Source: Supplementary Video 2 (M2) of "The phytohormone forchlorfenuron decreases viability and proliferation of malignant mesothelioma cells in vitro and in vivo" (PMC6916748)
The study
The authors expose cultured malignant mesothelioma cells and other cell lines to forchlorfenuron (FCF), a plant growth regulator that acts on septins, which are cytoskeletal filament proteins, and follow cell number, shape and viability.

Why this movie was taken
It is the treated half of a pair; the other movie shows untreated control cells. Human ZL55 cells, a line from an epithelioid mesothelioma, are grown in a culture dish with 80 µM FCF and recorded with an Incucyte live-cell imaging system. Single panel, greyscale transmitted-light images, with no fluorescent marker evident. The printed clock runs from day 0, 0:00 to day 3, 14:00 (86 h) over 45 frames, so about 2 h per frame. The printed scale bar is marked 0 to 100, presumably µm. Whether the clock starts exactly when FCF was added is not stated.

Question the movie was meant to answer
How do the number, shape and attachment of ZL55 cells behave over several days in FCF?

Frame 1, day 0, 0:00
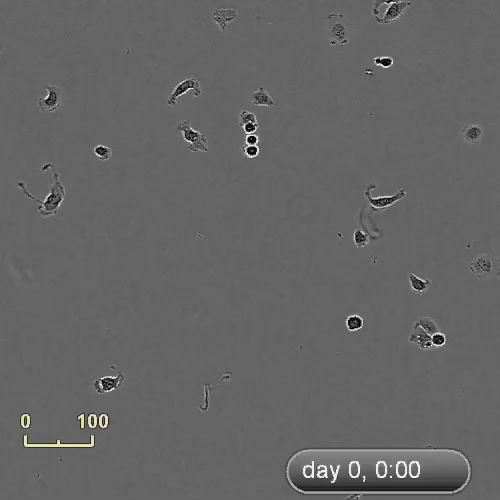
ZL55 mesothelioma cells normally stick to the dish through integrin adhesions, spread by pushing out an actin-rich edge, crawl, and round up briefly to divide. Septins are GTP-binding proteins that assemble into filaments along actin and the plasma membrane. In other cells they stiffen the cortex, help shape the cell and scaffold the cleavage furrow during cytokinesis. FCF is known from other work to over-stabilise septin filaments and reduce their turnover, though it also has effects unrelated to septins. The experiment therefore asks whether these cells can still spread, stay attached and multiply; without a label, septins themselves cannot be seen.

At the start, the population is sparse, roughly two dozen cells, mostly single, so there is ample room to grow. Many are attached: some lie thin and flat, with low contrast and ragged margins, while others are drawn into crescents or extend long, thin processes. Several are compact and bright-rimmed, because a thick, round cell refracts more light. These could be incompletely spread after plating, preparing to divide, or detaching; one frame cannot separate these options. The touching round cells might be recent daughters or chance neighbours. Since the time of FCF addition is unknown, this mixture of shapes cannot yet be attributed to the drug.

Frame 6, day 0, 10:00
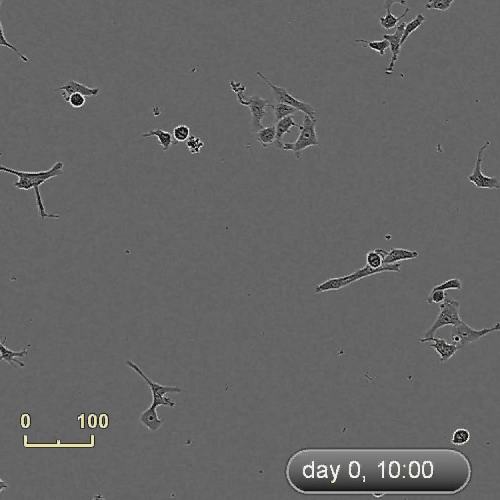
ZL55 cells are spreading, crawling and making contacts, so at this stage FCF has not abolished adhesion or actin-driven protrusion. Ragged crescents have become firmer spindles and triangles with long processes, and many neighbours now touch in small groups. The thin processes could be leading protrusions, or tails that retract slowly because adhesions fail to release; shape alone cannot show that septins are responsible.

The stacked round cells beside the upper-central group flattened within about 4 h, so they were viable and re-adhering, either after plating or after division. In that same group, a tight round pair at 6 h had spread by 8 h, and the group went from about five cells to six. A completed division is the likeliest reading, so cytokinesis probably can still succeed here.

One cell nearby has become a grainy, lobed cluster next to a round cell, suggesting blebbing and possible death. Total number has risen only modestly, with cells also crossing the field edges.

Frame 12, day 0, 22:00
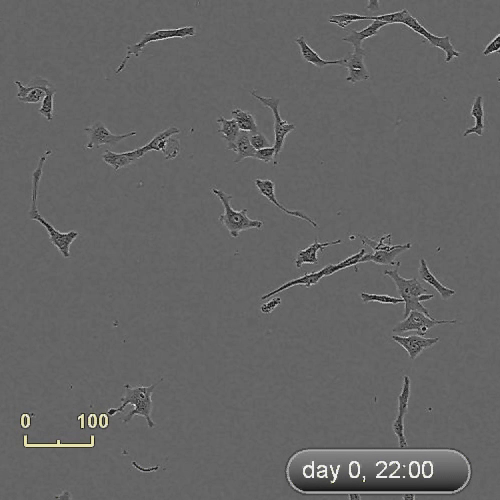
ZL55 cells continue to divide in FCF, and cytokinesis clearly succeeds at least once. The round cell on the long central spindle had a bar-like interior at 12:00, consistent with a metaphase plate, became two smaller round cells by 14:00, and these had spread by 16:00. A round pair near the right edge followed a similar course. If FCF is over-stabilising septins here, furrow ingression still completes, though delayed abscission cannot be ruled out.

Between divisions the cells crawl vigorously. One of those daughters probably travelled to the cell below the upper-central group, and by 22:00 it trails a long process back toward its origin. That favours a slowly released rear over a leading protrusion, at least in this cell.

The grainy cluster noted earlier appears to persist as material on a spreading neighbour, so a death there remains unproven. At 22:00 almost all cells are attached, many elongated, but net number has risen little, with cells also crossing the field edges.

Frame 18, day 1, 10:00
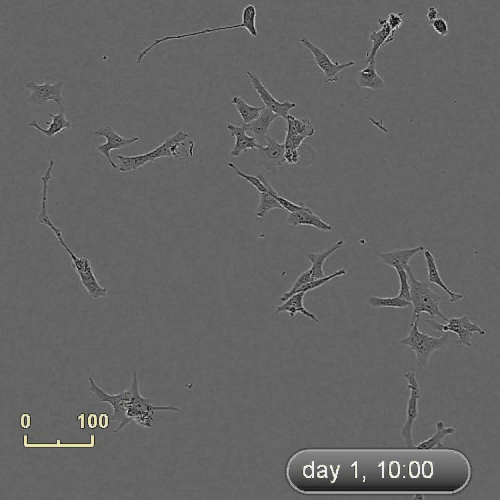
ZL55 cells still divide in FCF, but some now appear to be dying, so the population stays near thirty despite new daughters. The star-shaped cell below the upper-central group rounded into a smooth sphere at 2:00, was two lobes joined by a narrow waist at 4:00, and had separated and spread by 6:00. A round pair inside that group also flattened, so furrowing and re-adhesion still work.

Front movement and rear release are now clearly mismatched. The far-left cell crawled onward while its tail tip stayed put, stretching it to roughly 200 µm, and the top-left cell is a compact body on a similarly fine tail. This strengthens the slow-release reading. Impaired adhesion turnover or rear contractility could explain it; septin involvement is a guess without the control.

One cell near the right edge shrank into a blebbed cluster at 2:00, never re-spread, and is gone by 10:00, which suggests death and detachment rather than mitosis.

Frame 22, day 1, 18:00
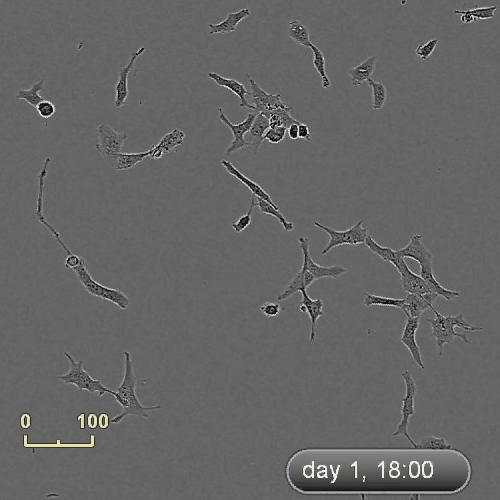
ZL55 cells go through a burst of divisions, and the population climbs from near thirty to roughly forty, so births now outpace losses despite FCF. In the right-hand cluster, the lower star-shaped cell became two rounded lobes by 12:00, and both had spread by 14:00. Two tight round cells beside the upper-central group at 18:00 are probably fresh daughters.

The top-left cell qualifies the slow-release idea: by 12:00 its tail was gone and its body was two-lobed, and by 14:00 there were two cells on a thin thread, apart by 16:00. Entry into mitosis probably dissolved its adhesions and let the cortex pull the tail in, so release is not blocked outright. The far-left cell, which did not divide, remains tethered.

Grainy material left the lower-left cells by 12:00, exposing two spread cells, so it was probably a dying cell or debris lying on them. The shrunken cell below centre could be entering mitosis or dying.

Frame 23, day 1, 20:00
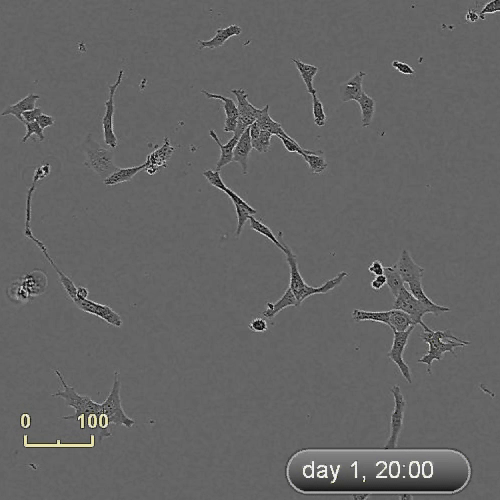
ZL55 cells complete another round of division in FCF while some lose their hold on the dish. The two round cells beside the upper-central group have both flattened and elongated, confirming them as daughters that re-adhered within 2 h. The round cell at the far left has been replaced by two, perhaps three, small spread cells beside its neighbour; three would suggest a faulty division, but the boundaries are too unclear to call it.

In the right-hand cluster, the star-shaped cell at the upper edge is missing from its place, and two dark, lobed bodies now sit nearby. They could be daughters or blebbing, dying cells. The lowest arm of the central star is also gone, and an out-of-focus clump, probably detached cells or debris, floats near the far-left cell.

The whole field has shifted together, so that common displacement is not migration; if the dish was disturbed, weakly attached cells could have come loose. The far-left cell stays tethered, and the shrunken cell below centre is still round and unresolved.

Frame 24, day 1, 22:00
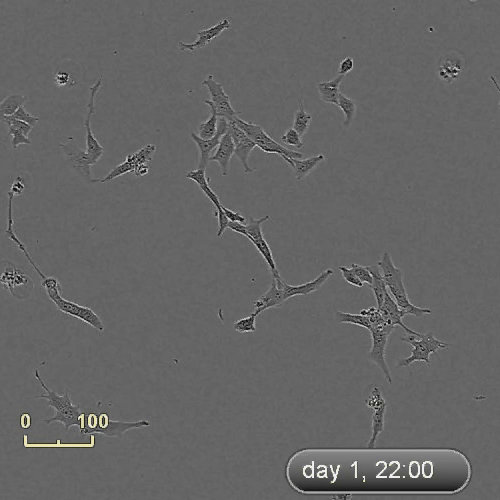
ZL55 daughters are re-attaching within one frame interval, so FCF still permits adhesion and spreading after division. The two dark, lobed bodies beside the right-hand cluster are now small, angular, attached cells. They were therefore daughters of the missing star-shaped cell, not blebbing remnants. The shrunken cell below centre has also flattened and touches the central star. It was viable, but only one cell is visible, so it may have rounded temporarily without dividing, or a sister was lost.

Motility continues: the top centre-right pair has probably crawled toward the upper-central group. Near the old star, one cell body now has a broad front with a narrow tail pointing back to the star, suggesting its contents advanced along an arm. The far-left cell remains tethered.

Grainy clumps now sit on the right-hand cluster and the cell below it, while others float out of focus. These may be dying cells or settled debris; total number stays near forty.

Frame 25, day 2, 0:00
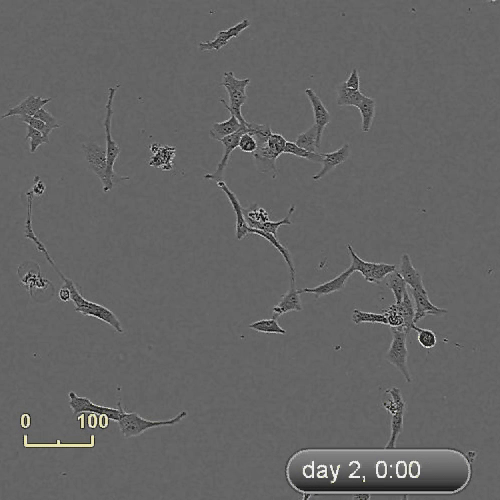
ZL55 cells are rounding up and contracting within the same two hours, so a fresh wave of probable mitotic entry coincides with cells of uncertain fate. The many-pointed cell below the right-hand cluster has pulled in its arms and become a smooth, bright-rimmed sphere still linked to a neighbour by a thin strand. Two cells in the upper-central group have also rounded. Smooth outlines favour mitotic entry, but daughters are not yet visible.

By contrast, the spindle cell carrying grainy material near the left pair has been replaced by an irregular, blebbed cluster. That could be collapse toward apoptosis, but a contracted or blebbing mitotic cell with debris lying on it would look much the same. Another grainy clump now lies where a small dark cell sat above the central star; settled debris is an alternative.

The star's right arm now looks like a separate spindle cell, so the "star" was probably several touching cells rather than one. The lower-left cell retracted its long process without dividing, so slow release is not universal; the far-left cell stays tethered.

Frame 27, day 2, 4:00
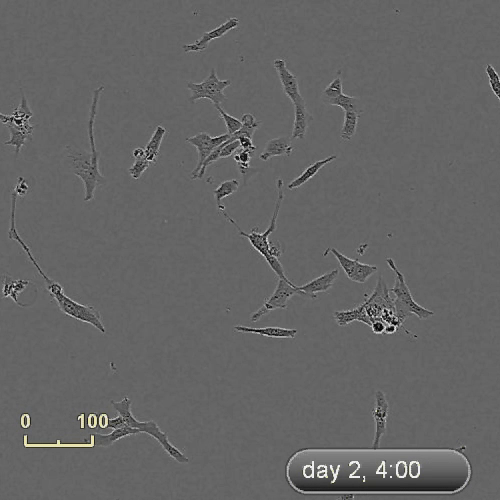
ZL55 cells are still completing division in FCF, and vigorous surface blebbing proves not to mean death. The blebbed cluster near the left pair was a compact round body at 2:00 but by 4:00 has become spread, elongated cell material, perhaps two cells, with a small grainy body attached. A blebbing mitotic cortex, or transient contraction, fits this recovery.

In the lower-left pair, rounding and re-spreading are both fast: the long cells had pulled into a compact mass by 2:00, and now about three spread arms or cells radiate from it, so one cell probably divided.

The sphere below the right-hand cluster drew up against it by 2:00, where two smaller round bodies now sit among grainy material. They could be daughters, or dying remains of it and the missing lower cell.

The upper-central group has loosened, with cells to its right and below now standing apart and dark, beaded bodies of uncertain fate at its edge. The clump above the star largely cleared, favouring debris. The far-left cell remains tethered.

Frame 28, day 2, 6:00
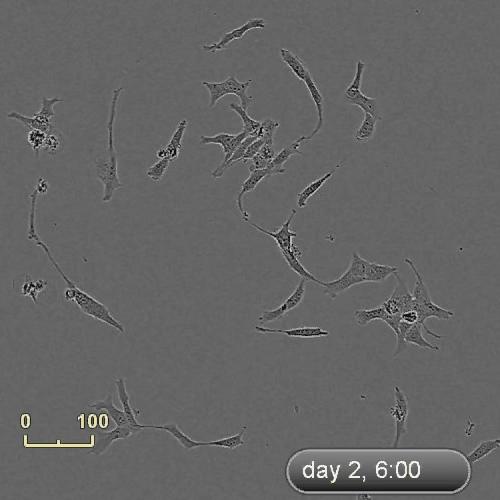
ZL55 daughters re-spread within two hours, so the dark, rounded bodies in two groups were mostly living cells. Below the right-hand cluster, the two round bodies have given way to new flat, pointed arms, most likely daughters of the earlier sphere; one compact, bright-rimmed body remains and could be a dead cell. In the upper-central group, a flat, granular cell now lies where the beaded bodies were, which again fits blebbing that resolved as adhesion returned.

The loosened group is regathering: the cells to its right and below have crawled back and elongated into contact with it. The old star's right arm now adjoins the neighbouring triangular cell and reaches the right-hand cluster, while its lower-left cell has let go. Its upper process shortened by roughly 40 µm, so retraction can be quick without rounding.

The lower-left cells now extend into a chain joined by thin strands, supporting a division there. By contrast, two grainy bodies beside the left pair may be dying or blebbing, and the far-left cell stays tethered.

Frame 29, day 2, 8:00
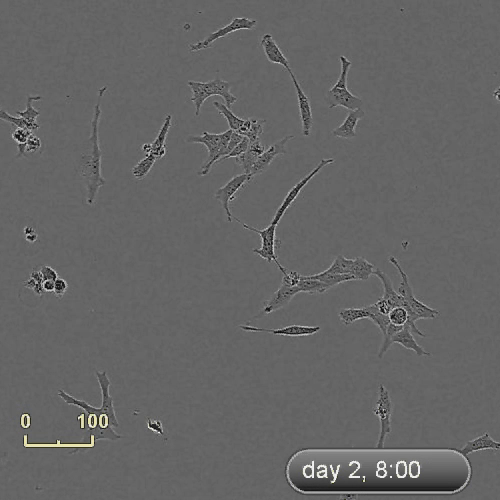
ZL55 cells lose their grip in some places while their neighbours stretch and crawl. The far-left cell, tethered since about day 0, 20:00, has lost its spread body and tail within 2 h. Several small, round bodies now adjoin the neighbouring grainy clump, and a two-lobed fragment lies nearby. Its anchors have failed at last; rounding to divide, temporary contraction or collapse would each release them, and this frame cannot choose. The right half of the lower-left chain has similarly been replaced by one compact, bright-rimmed body.

The compact body I suspected was dead in the right-hand cluster is now a larger, smooth sphere, which favours mitotic entry.

Elsewhere protrusion is brisk. The spindle above the old star lengthened from roughly 80 to 130 µm and now touches it, while the star's lower cell joined the triangular cell, carrying its grainy body along. The long top cell has released the upper-central group and is clearly two bodies on a thin strand, so it was probably two cells. The field's common shift resembles many earlier ones in which cells kept their hold, so it does not explain these detachments.

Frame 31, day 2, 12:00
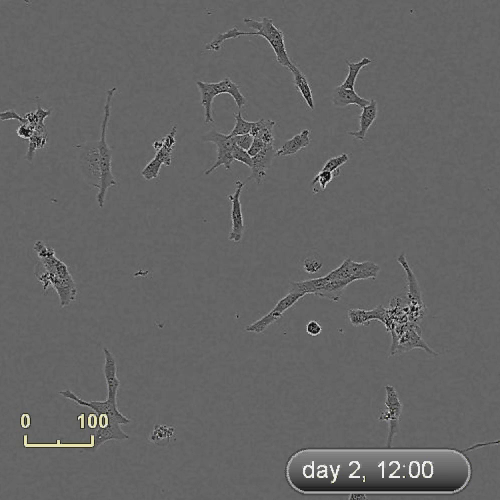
ZL55 cells split into recovery and collapse over these 4 h. At the far left, the round bodies flattened by 10:00 and had become a roughly 100 µm elongated cell or pair by 12:00, still carrying grainy material. The released cell was therefore at least partly viable, and division or temporary rounding fits.

The old star cell shows the opposite course. By 10:00 it had contracted into a blebbed cluster on the spindle's lower end, and by 12:00 only a compact bright body remained there, while the spindle shortened to about half its length. Apoptosis is likely, though earlier blebbing cells recovered. The compact body at lower left is now a grainy, fragmented clump, also suggesting death.

In the right-hand cluster, the smooth sphere gave way to dark, blebbed bodies and then scattered grainy material, so successful division is unproven. The spindle below the triangular cell retracted progressively into a small sphere, either entering mitosis or dying. Upper-central cells remain spread and in contact, though two neighbours have largely pulled away.

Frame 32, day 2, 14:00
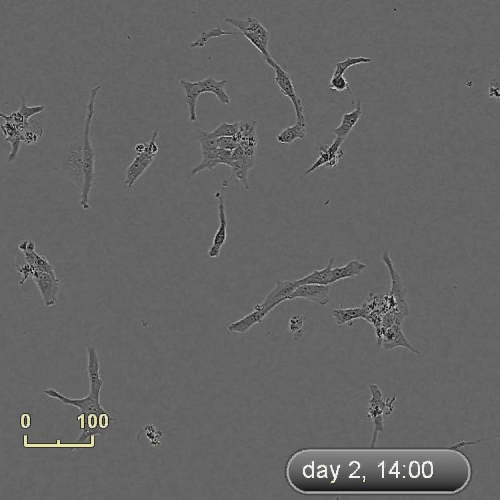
ZL55 cells stay motile and contractile while at least one disintegrates. The small sphere below the triangular cell has become a grainy, fragmented body, so apoptosis now looks likelier than mitosis, though earlier blebbing cells recovered. The clump above that cell is gone, probably detached, and the lower-left fragmented body has not re-spread.

The old star's spindle partner has instead regrown a pointed process beyond the collapsed material and reached the cell above it, so this pair was not wholly lost. In that neighbouring pair, the upper cell has rounded into a dark, bright-rimmed body, leaving a fine thread to its partner; it may be entering mitosis or simply contracting.

The cell below the upper-central group crawled roughly 25 µm away, drawing out a thin, beaded tail and apparently leaving a bead behind. That again fits incomplete rear release. The cell right of the group joined the elongating chain above, while the group itself tightened. The field's common shift is not migration.

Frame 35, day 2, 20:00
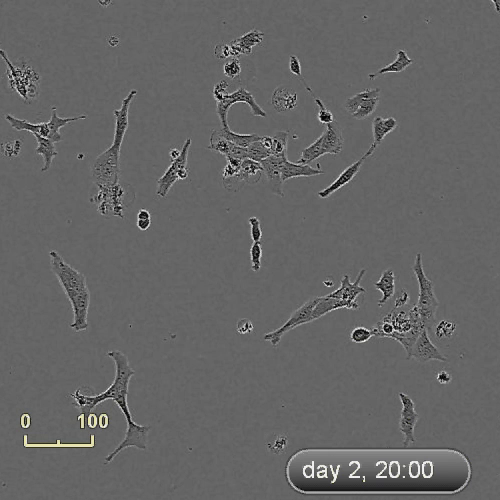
ZL55 cells are still dividing in FCF, while a crop of loose, probably dying material is redistributed over them. The cell below the upper-central group retracted its beaded tail, became a compact teardrop by 18:00, and by 20:00 is two similar bodies joined end to end at a narrow waist. This is most likely a late division, and tail release again precedes it. A tight, round doublet also lies near the left pair, where no cell sat at 18:00, so it probably drifted in loosely attached.

The dark rounded cell in the right-hand pair flattened by 16:00 into two halves divided by a seam, probably daughters; the short, bright bar beside the seam is a particle this cell has carried since day 0, not a boundary. Its partner below rounded in turn at 16:00 and had re-spread by 18:00. At the right-hand cluster, a flat cell has become a smooth sphere since 18:00, favouring mitotic entry.

The triangular chain shed its right-hand cell, which crawled to the cluster by 18:00 and then let go.

Grainy clumps have left some far-left cells, exposing intact cells, while many appear elsewhere. Cell contrast sharpens in the untreated dish at the same clock time, so handling or imaging contributes, and not all clumps are deaths in place.

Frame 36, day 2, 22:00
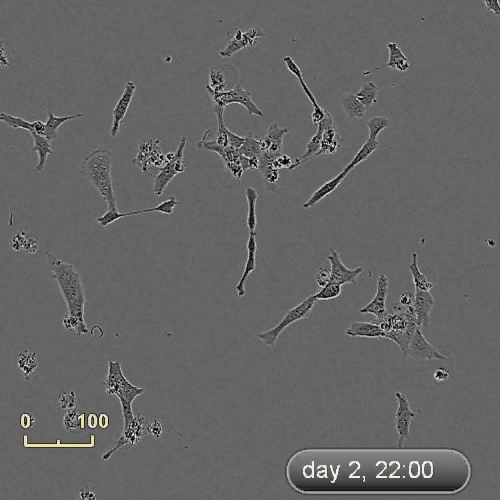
ZL55 daughters are spreading and pulling apart in FCF, yet they remain joined by narrow links. The end-to-end pair below the upper-central group doubled its length from roughly 80 to 160 µm while keeping its waist. Near the left pair, the tight round doublet has become two attached bodies about 100 µm apart on a fine strand, most likely daughters crawling away from a recent division. Furrowing evidently worked; the strand could be an uncut cytokinetic bridge, fitting late abscission, or merely a membrane tether.

Below the flat, seamed daughters on the right, the chain built from the old star's spindle and the cell above it now reads as three bodies in line. That upper cell rounded at 16:00, so two of the three may be its daughters. The smooth sphere beside the right-hand cluster flattened into one spread cell; with no sister visible, my mitotic reading is unproven.

The left pair has separated. Its lower cell, freed of grainy material, is intact, while grains now sit on the upper-central group, again favouring resettled debris over new deaths in place.

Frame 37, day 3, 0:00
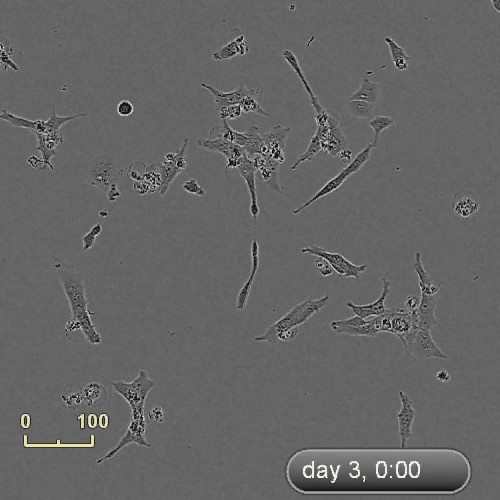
ZL55 daughters are letting go of each other, so the narrow links left after division can part in FCF. The end-to-end pair below the upper-central group has split across a gap of roughly 30 µm: the upper cell has broadened into the group, trailing a bulb-tipped rear and a faint remnant, while the lower cell stays a thin spindle. The fine-strand pair has also lost its strand, and its probable right-hand daughter is now compact and farther away. Abscission may be late rather than blocked, though crawling forces could simply have torn the bridge.

Rear adhesions also give way. The upper-right cell has lost its tail and left dark fragments along its former path, which suggests tearing as much as retraction. The triangular chain has separated into two elongated parts.

The upper-left spindle has become a smooth sphere, consistent with mitotic entry, although detachment is possible. Below it, the large flat cell has lost its tail and shrunk to a granular patch of uncertain fate. Grainy clumps again shift between cells.

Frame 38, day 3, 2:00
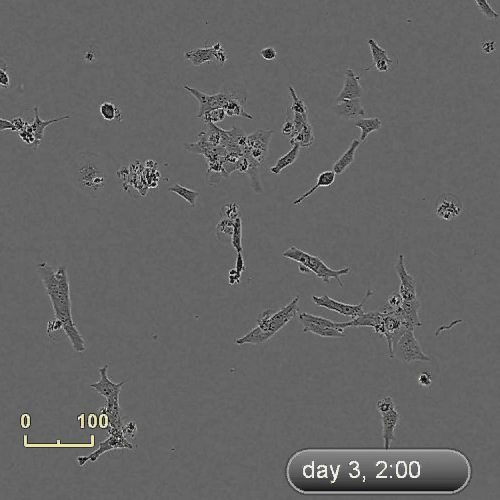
ZL55 cells joined in elongated chains contract and part, so apparent single long cells resolve into separate ones under FCF. In the right-hand chain, the lower cell has pulled into a compact teardrop, its tail tip advancing roughly 30 µm. The middle cell is now distinct beyond a narrow junction, strengthening the three-cell reading. This could be mitotic entry or contraction. The thin process above the cells just right of the upper-central group has also broken, leaving a compact body near its old tip while the rest recoiled.

The recently split pair diverges. The upper cell's bulb-tipped rear has disappeared, probably withdrawn into the group, whereas the lower cell has shortened into a beaded, waisted form with a blebbed end. It may be dying, although blebbing cells have recovered before.

The compact probable daughter from the fine-strand pair has re-spread, but its presumed sister is gone from its place and probably detached. A neighbouring spindle is no longer recognisable within the grainy cluster. The upper-left sphere remains round, with division still unproven.

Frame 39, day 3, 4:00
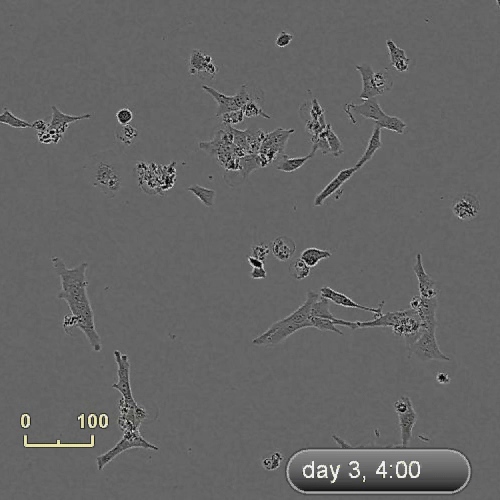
ZL55 cells contract and re-extend within hours in FCF, so shortening alone predicts neither division nor death. In the right-hand chain, the teardrop has become a spindle again without producing two cells, so contraction is the better reading there. Its upper neighbour now meets the cells above, rebuilding the chain.

The waisted lower cell of the split pair has collapsed from roughly 100 µm to two small, touching bodies that together span about 30 µm. Apoptotic shrinkage or rounding into small daughters both fit. To its right, the long, flat cell that was the upper part of the triangular chain has contracted into a compact comma beside a grainy body. A rear process of the upper-central group has also withdrawn.

Adhesive spreading continues: the lower part of the triangular chain has broadened into a sheet and met cells reaching out from the right-hand cluster, bridging what was a gap.

The upper-left sphere is now round for a third successive frame, suggesting delayed mitosis or weak attachment, and the top-left spread cell appears reduced to a grainy, blebbed cluster.

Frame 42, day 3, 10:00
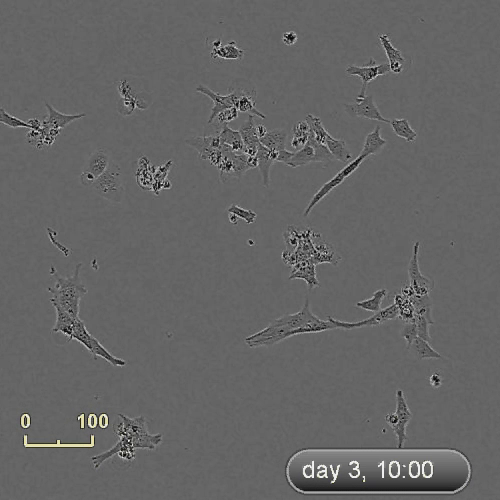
ZL55 cells are re-spreading and trading neighbours in FCF while a few collapse. The compact comma cell flattened by 6:00 and had two arms by 8:00, so it was contracted, not dying. The spindle above the triangular sheet flattened by 6:00, and by 8:00 two cells lay there. One crawled up into the grainy cluster by 10:00, leaving a fading strand that points back to the sheet, while the other shortened toward the right-hand cluster. No rounding was caught, so they were probably two cells already.

The lower-left chain's upper cell probably let go, appearing as a rounded body at the tip of the left pair by 6:00, then re-extended into a spindle there, suggesting that adhesions can be released and rebuilt within hours.

The two small touching bodies fragmented by 6:00, favouring apoptosis over daughters. The upper-left sphere, still round at 6:00, had by then a pale, thin-rimmed disc beside it, and by 8:00 was a grainy body with the disc attached. A ballooned membrane bleb fits better than a spread margin, so death is likelier than delayed mitosis. The grainy sphere near the right edge is gone, probably detached.

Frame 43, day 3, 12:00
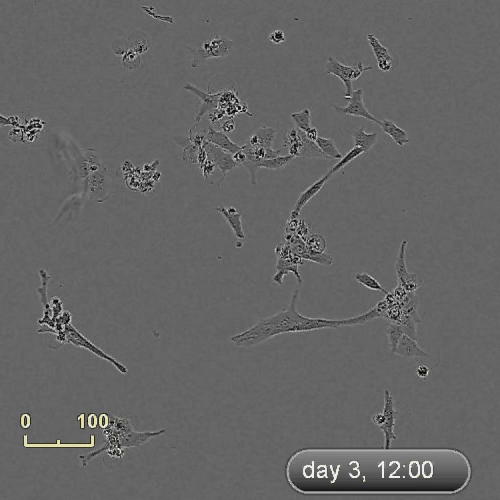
ZL55 cells keep re-forming contacts late in FCF, but several spread cells lose area. In the lower-left pair, the upper cell has collapsed from a broad sheet to blebbed bodies with a thin process left behind, while the lower cell has stretched its tip roughly 25 µm farther. Contraction with weakened adhesion fits, and apoptosis is possible; earlier blebbing cells recovered. Beside the left edge, a triangular cell has likewise withdrawn into, or come loose from, its grainy clump.

Spreading persists elsewhere. The blebbed cell above the upper-central group again has a flat margin, so it was alive. The right-hand chain now narrows between its middle and lower cells and meets the grainy cluster below.

The former upper-left sphere is missing from its place, and grainy material with thin-rimmed, balloon-like blebs lies about 70 µm away. If it is the same cell, membrane failure and detachment are likely, making death likelier than delayed mitosis. Out-of-focus strands nearby are probably floating debris.

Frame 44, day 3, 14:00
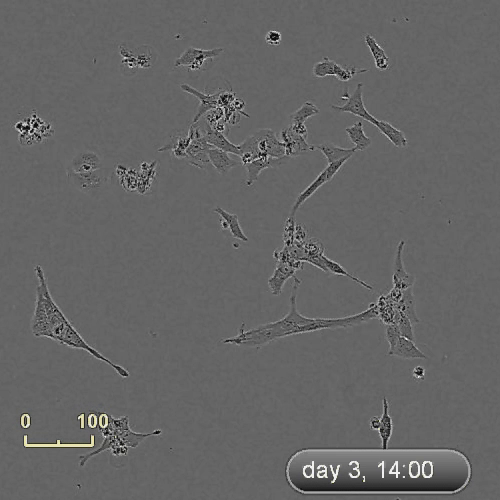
ZL55 cells still adhere and protrude after 86 h in FCF. The lower-left pair, collapsed into blebbed bodies at 12:00, has re-spread into a broad triangle within 2 h, so reversible contraction or a quick division fits better than apoptosis there.

The small spindle beside the right-hand cluster has gone, and a cell at the grainy cluster now trails a roughly 70 µm process toward that spot. It probably crawled across with slow rear release, though a new protrusion is possible. The upper-right cell lost its lower process, which tore off with the bright particle that has marked this lineage since day 0. The right-hand chain dropped its top cell and joined the upper-central group.

The ballooned remnant and left-edge clump stay grainy, consistent with death. Overall, roughly two dozen cells became only some 30 to 40 despite repeated divisions, covering about 20% of the field. Untreated cells that started equally sparse cover nearly 90% by the same clock time. The stall is therefore not normal for this line, although losses, slow cycling and field-edge crossings cannot be weighed separately here.

